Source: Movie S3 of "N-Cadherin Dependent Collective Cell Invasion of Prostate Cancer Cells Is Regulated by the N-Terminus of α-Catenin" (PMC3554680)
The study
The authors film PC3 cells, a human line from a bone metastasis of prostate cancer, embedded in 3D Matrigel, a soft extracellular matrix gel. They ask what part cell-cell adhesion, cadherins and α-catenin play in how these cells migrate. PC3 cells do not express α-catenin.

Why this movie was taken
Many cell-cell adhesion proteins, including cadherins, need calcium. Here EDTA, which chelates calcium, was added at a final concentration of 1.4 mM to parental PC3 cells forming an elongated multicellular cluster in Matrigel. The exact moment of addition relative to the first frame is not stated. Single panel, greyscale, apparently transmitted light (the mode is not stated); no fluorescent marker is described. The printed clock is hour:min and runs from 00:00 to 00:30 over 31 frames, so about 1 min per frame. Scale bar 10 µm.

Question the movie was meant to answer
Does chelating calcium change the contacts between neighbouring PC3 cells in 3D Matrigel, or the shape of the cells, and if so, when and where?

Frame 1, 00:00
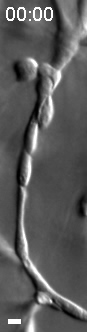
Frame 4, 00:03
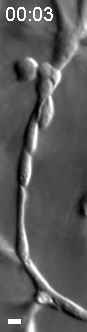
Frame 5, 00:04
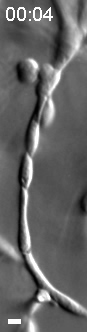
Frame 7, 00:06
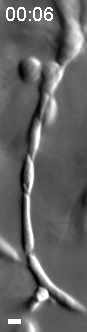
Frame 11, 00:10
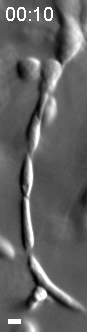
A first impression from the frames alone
The cord cell contracts before either contact fails and stretches its neighbour. If EDTA only cut adhesion, cells should recoil after separating. Here the cord cell goes from over 50 µm to roughly 39 µm between 00:04 and 00:10 with both end contacts still joined. Over the same minutes the spindle cell is drawn from about 25 to about 34 µm. Net shortening ahead of rupture suggests that matrix grip along the cord slips first, or that contractility rises. The contact may then be broken by this pull as well as weakened by calcium loss. That is a different sequence from simple cadherin release. Actomyosin as the motor is inferred.

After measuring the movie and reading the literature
Chained cancer cells shorten before they separate
In one chain of prostate cancer cells in a gel, filmed around calcium removal, one long cell shortened and its neighbour was drawn out while a thinning bridge still held the long cell's other end, and it shortened about twice as fast once that bridge broke.

What cannot be tested comes first. This is one chain in one movie, with no inhibitor, no integrin test and no untreated chain at the same frame rate, so the cause of what follows is open. Neither of the two other movies opened has EDTA.

What is seen is that the chain changes shape before it is fully apart. Nothing moves for four frames. Between frames 4 and 5 brightness and focus change, plausibly when EDTA was added, though the paper does not say. The long cord cell then shortens from 48 µm in frame 5 to 39 µm in frame 11 and widens by about 9%, close to constant volume. Part of this overlaps a focus disturbance, but in steadier frames 7 to 11 it still shortens at 1.2 to 1.45 µm per minute at three edge thresholds. The spindle neighbour lengthens from about 26 to 35 µm between contacts and narrows, and an internal granule moves towards the cord. That is one of two neighbours; the other leaves the frame.

The first reader's order needs correcting. The bend contact is not intact: its contrast falls from 60% of the cord's in frame 5 to 29% in frame 10 and background in frame 13. Shortening precedes separation, not the start of failure.

When that bridge goes, shortening doubles to about 2.9 µm per minute and switches from the upper end to the freed lower end, and the spindle body begins to shorten. I infer that the bridge carried load. Several results go against a simple tug-of-war. The spindle-cord contact, which must carry the pull, keeps its contrast until the bend contact breaks and only then thins. The spindle's later shortening passes its starting size at one threshold, so may be rounding. Its upper neighbour retracts too while their contact thins, so the spindle may be drawn from both ends.

The best account is joint: chelation loosens cell-cell and probably matrix grip, and cells held long then retract, adding load to weakened contacts. Stored tension, raised contractility and plain rounding are not separated.

The paper reports dissociation over 30 minutes. Its Figure 1E shows this field, including the 10 minute frame, without comment on shortening; Figure S3 is another experiment. The nearest known work has myosin IIA driving rounding and junction loss after EGTA in epithelial sheets, and ROCK-dependent rounding after EDTA in single HeLa cells. What remains new is the sequence in one 3D chain.

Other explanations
1. Cadherin release plus recoil of tension already present, no rise in contractility: for, C thins from frame 5 and retreat speeds up on release; against, shortening at 1.2-1.45 µm/min with a bridge still there, though a yielding contact allows this. Likelihood 0.45; overlaps the best explanation, not excluded.
2. EDTA raises contractility: for, ROCK or myosin dependence in other cells; against, no force, myosin or inhibitor data. Likelihood 0.35, not separable from 1.
3. Cell-autonomous rounding with no important load on contacts: for, other cells in the field round in the same half hour and B does not thin under the pull; against, the spindle lengthens instead of rounding, and the shortening end switches at release. Likelihood 0.3.
4. Tilt, refocus or stage shift: for, disturbance in frames 4-7; against, width gain and continued change after 7. Explains much of the 57 to 48 step; 0.1 for frames 7-11.
5. Gel or osmotic deformation: for, lower structures move up 3-4 px at frames 4-6; against, neighbours change length oppositely. 0.08.
Likelihoods overlap and do not sum to one.

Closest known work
Nearest: PMC1920554 (opened): SK-CO15 epithelial sheets in EGTA round and detach from neighbours; NMMIIA knockdown prevents rounding and attenuates junction disassembly. Same: calcium loss separates cells with contraction. Differs: 2D epithelium, EGTA, 1 h endpoint, no live lengths.
PMC10165398 (opened): HeLa cells losing adhesion, including by EDTA, round through ROCK-dependent remodelling, with feedback between adhesion loss and contractility. Differs: single cells, 2D, no cell-cell load.
PMC1444913 (opened): contractile F-actin rings in calcium-depleted epithelium. Differs as the first.
Left as new: only the minute-by-minute sequence in one 3D chain, with a neighbour drawn out before the far contact parts. Ten searches' titles and openings showed no such case, which is a limited search.

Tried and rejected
My first statement that the spindle does not shorten after release: corrected. It came from contact-to-contact length, which includes the thin tails; the body at half-height shortens from frame 13. Expectation that the loaded contact B would thin first: came out against, B thins only after C breaks. Full 57 to 39 µm drop as contraction: rejected. Pure tilt or focus artefact: rejected for frames 7-11. Gel texture as beads: too weak for a strain map. Left-hand cell as free-ended control: defocused and initially near the bend contact, not independent. Bend-cell midpoint as a recoil marker: moves down about 2.5 px after frame 10 but back up by frame 17-21, so mixed and not used. First registration script failed, redone. Cord end tracking failed in frames 28-29, doubtful in 31, and undefined at some thresholds in frames 1-10.

